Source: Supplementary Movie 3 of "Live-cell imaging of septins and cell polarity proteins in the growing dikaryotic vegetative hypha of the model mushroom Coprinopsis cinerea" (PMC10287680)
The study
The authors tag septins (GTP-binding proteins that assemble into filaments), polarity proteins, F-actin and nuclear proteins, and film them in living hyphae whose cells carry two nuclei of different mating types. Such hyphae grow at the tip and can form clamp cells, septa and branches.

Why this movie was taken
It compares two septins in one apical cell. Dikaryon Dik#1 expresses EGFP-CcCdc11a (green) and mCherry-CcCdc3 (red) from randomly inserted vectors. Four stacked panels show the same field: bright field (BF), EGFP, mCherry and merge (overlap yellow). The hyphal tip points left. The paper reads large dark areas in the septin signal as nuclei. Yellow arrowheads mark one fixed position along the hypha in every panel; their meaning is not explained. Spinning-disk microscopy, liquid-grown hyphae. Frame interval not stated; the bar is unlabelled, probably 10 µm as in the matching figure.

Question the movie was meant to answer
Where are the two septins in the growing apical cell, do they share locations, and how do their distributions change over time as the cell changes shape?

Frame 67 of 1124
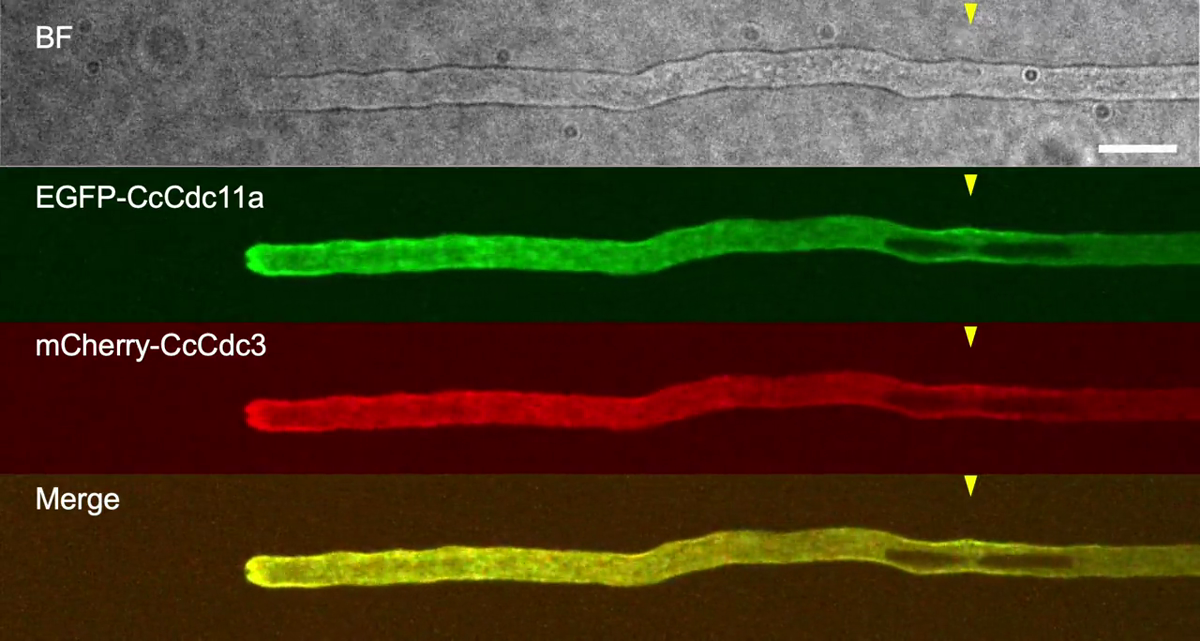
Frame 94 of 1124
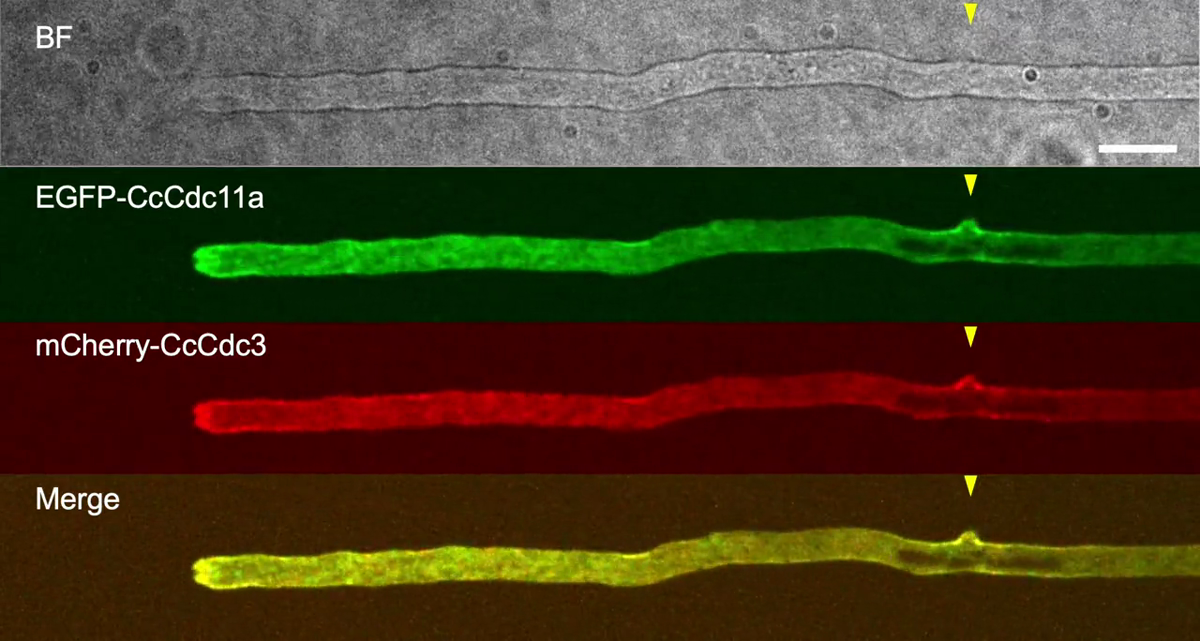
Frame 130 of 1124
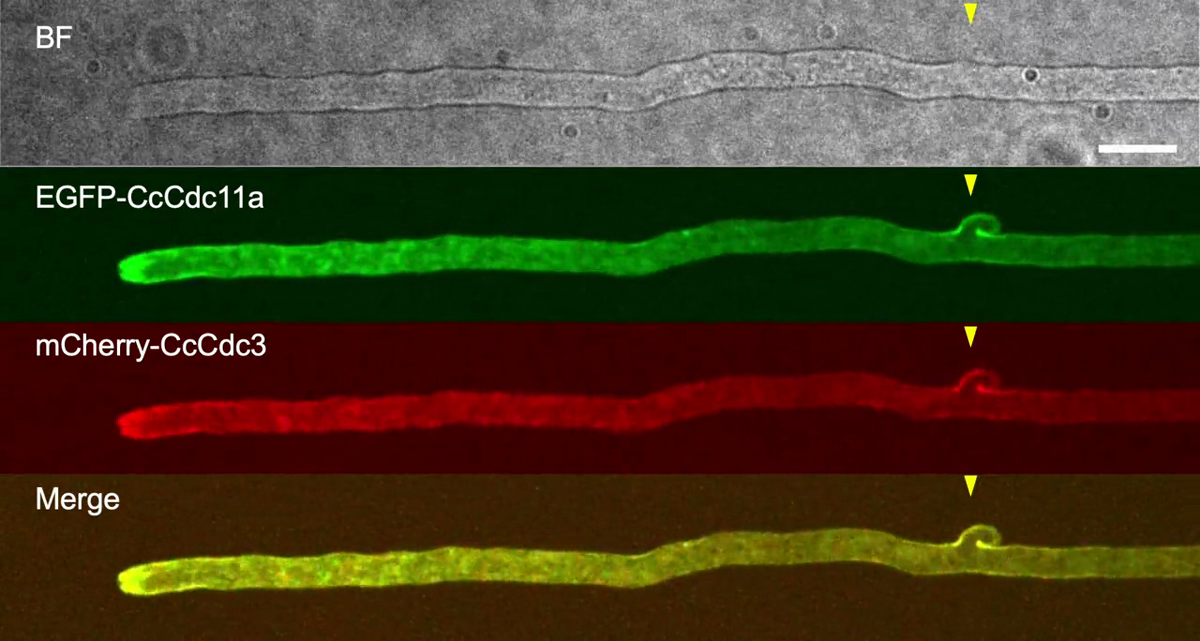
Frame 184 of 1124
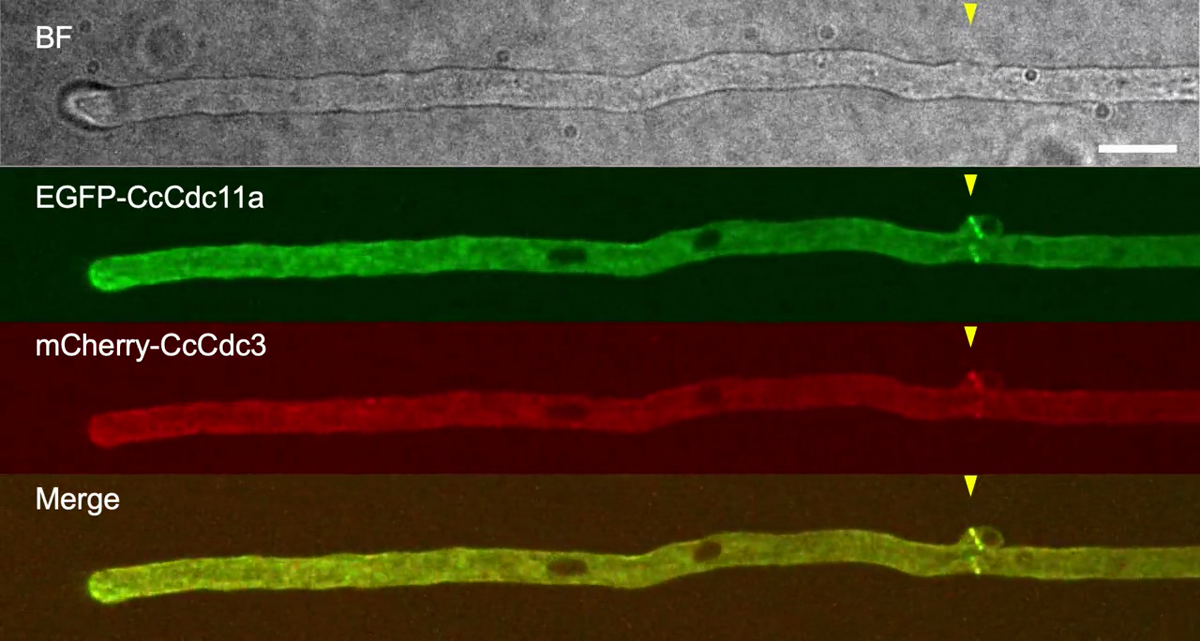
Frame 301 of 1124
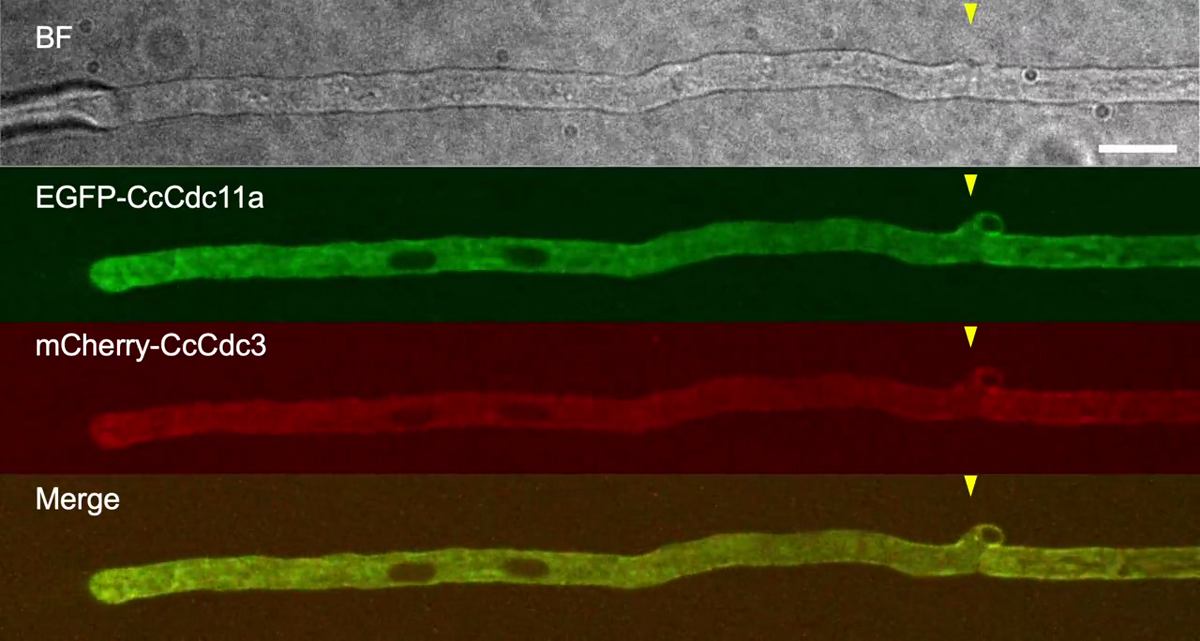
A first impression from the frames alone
At both clamp sites the septin patch forms over the gap between the two nuclei, before the wall swells. At the first site a cortical CcCdc11a/CcCdc3 patch lies where a septin-containing strip separates the two nuclear areas, and it strengthens before the cone appears. At the second site the rear nucleus slides back, a gap opens, a cortical CcCdc11a spot lies beside that gap (about 577-592), and a bulge rises there (623-715). Clamps are known to form near the nuclear pair. The apparent use of the internuclear gap, repeated in one lineage, suggests that the gap or the microtubule arrays of two adjacent nuclei locate the septin patch. Alternatively, septin cytoplasm in the gap may simply make the cortex there look brighter, and two sites are too few to exclude chance.

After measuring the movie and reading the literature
Septins gather near paired nuclei before a clamp
In one growing mushroom cell two septins brighten on one side, near the boundary between its two nuclei, before the wall clearly bulges; the authors already report this for the first of the two sites, and at the second, weaker site the bulge rises beside the bright spot rather than at it.

The test the idea most needs, moving the nuclei and asking whether the septin patch follows, cannot be made with these movies, so what places the patch is untested.

When a dikaryotic mushroom cell prepares to divide, its two nuclei come together and a small backward hook, the clamp, grows from the side wall. The first reader proposed that septins gather over the gap between the nuclei before the wall swells, at two successive sites.

In this one hypha, septin brightening precedes the clear bulge at 2 of 2 sites, but lies over the gap with the bulge rising at the patch in only 1 of 2. At the first site, normalised EGFP on one side rises from 0.97 to 1.70 by frames 55-61 while the opposite side stays near 1.2; the clear bulge follows at about frames 71-85. Against this, a wall shift of about 1 px is already present at frames 39-45, and the signal dips to 1.31 just before the bulge.

At the second site EGFP in a window chosen after the fact rises from 1.05 to 1.26 at frames 561-579, before the wall clearly moves at about frames 601-639. Measured at the gap centre, however, the signal is not one-sided until frame 619, and the wall baseline wanders by about half a pixel. The bulge rises 1-5 µm nearer the tip than the septin maximum and never hooks, so calling it a clamp is an inference.

Elsewhere, a spot or bulge lies near the nuclear junction in 3 of 5 movies opened: Spa2 in Movie 9, Cla4 in Movie 13, the bulge in Movie 2. Two were unreadable. None gives a measured septin rise before the bulge; Movie 2 tracking failed. Nuclei overlap or abut without a clear gap beforehand in Movies 2 and 13, and one further pair in Movie 2 keeps gaps with no bulge in EGFP. This favours the nuclear pair, not the gap, as the landmark, but correlation is all there is.

The paper already says most of this. The Fig 4 legend, for this movie, states that both septins began to assemble at one side of the hyphal tube between the two conjugate nuclei and that the wall then began to protrude. The text adds that the protrusion starts between the nuclei or near the front edge of the posterior one. Fig 6b draws septins at the base of the bulge. Figs 1, 2 and 5 were not opened. What is left is one unmentioned, unfinished site and the numbers. Searches returned no closer result.

Verdict: a real observation, mostly reported already, with an untested cause. Interest is low.

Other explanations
1. Septin-rich cytoplasm in the gap brightens the adjacent cortex: about 10% at site 1, about 25% for the early signal at site 2. For: the opposite cortex is also brighter beside the gap (ratio up to 1.26 at site 1 before the bulge, 1.37 at site 2). Against: the later signal is one-sided (1.70 vs 1.15 at site 1; 1.53 vs 1.06 at site 2).
2. Septins follow slight wall curvature, so swelling comes first: about 20%. For: about 1 px shift by frames 39-45 at site 1; slight pre-existing contour irregularity at site 2. Against: site 2 EGFP rises over 561-599 with no net wall rise, though the wall baseline wanders by about 0.5 px.
3. Chance coincidence with the gap: not excluded with 2 sites in one hypha.
4. Site 2 is a stalled outgrowth or branch, not a clamp: open; no hook, mitosis or septum seen there.

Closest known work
Nearest and only paper opened: PMC10287680 (source). Same cell, patch, position and order for site 1. Left as new: the numbers, and the unmentioned second site (n = 1, unfinished). Found by search, not opened: PMC2946335 (Ustilago maydis septins and morphogenesis), PMC2845612 (abstract: septin rings at the bases of emerging hyphal initials), PMC12173370 (septins at the base of hyphal branches), PMC8950801 (abstract: nuclear location and synchronous division in dikaryotic hyphae are microtubule-dependent). None of the text returned reports septins at an internuclear gap. The source's introduction cites earlier work (ref. 38, not opened) that the clamp arises from wall under which the two nuclei overlap.

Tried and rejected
First site 2 montage used wrong panel rows; redone. Automatic gap position at site 2 before frame 521, and at site 1 before frame 43, jumped to the flanks and is not used. Movie 2 edge tracking failed where nuclei are dark and the script stopped before the second pair, so Movie 2 is by eye only. Saturated pixels are 0.6-0.8% of the green panel, labels included. Near-repeated frames exist (52 of 546 intervals), so standard errors are somewhat too small. Cortex values were divided by the within-frame cell median against bleaching. The mCherry measure assumed the same row offset as green (panel profile peaks 79 and 80). Bright field was too noisy to time the first wall movement; wall positions come from the EGFP edge, which a brighter cortex can push slightly outward.

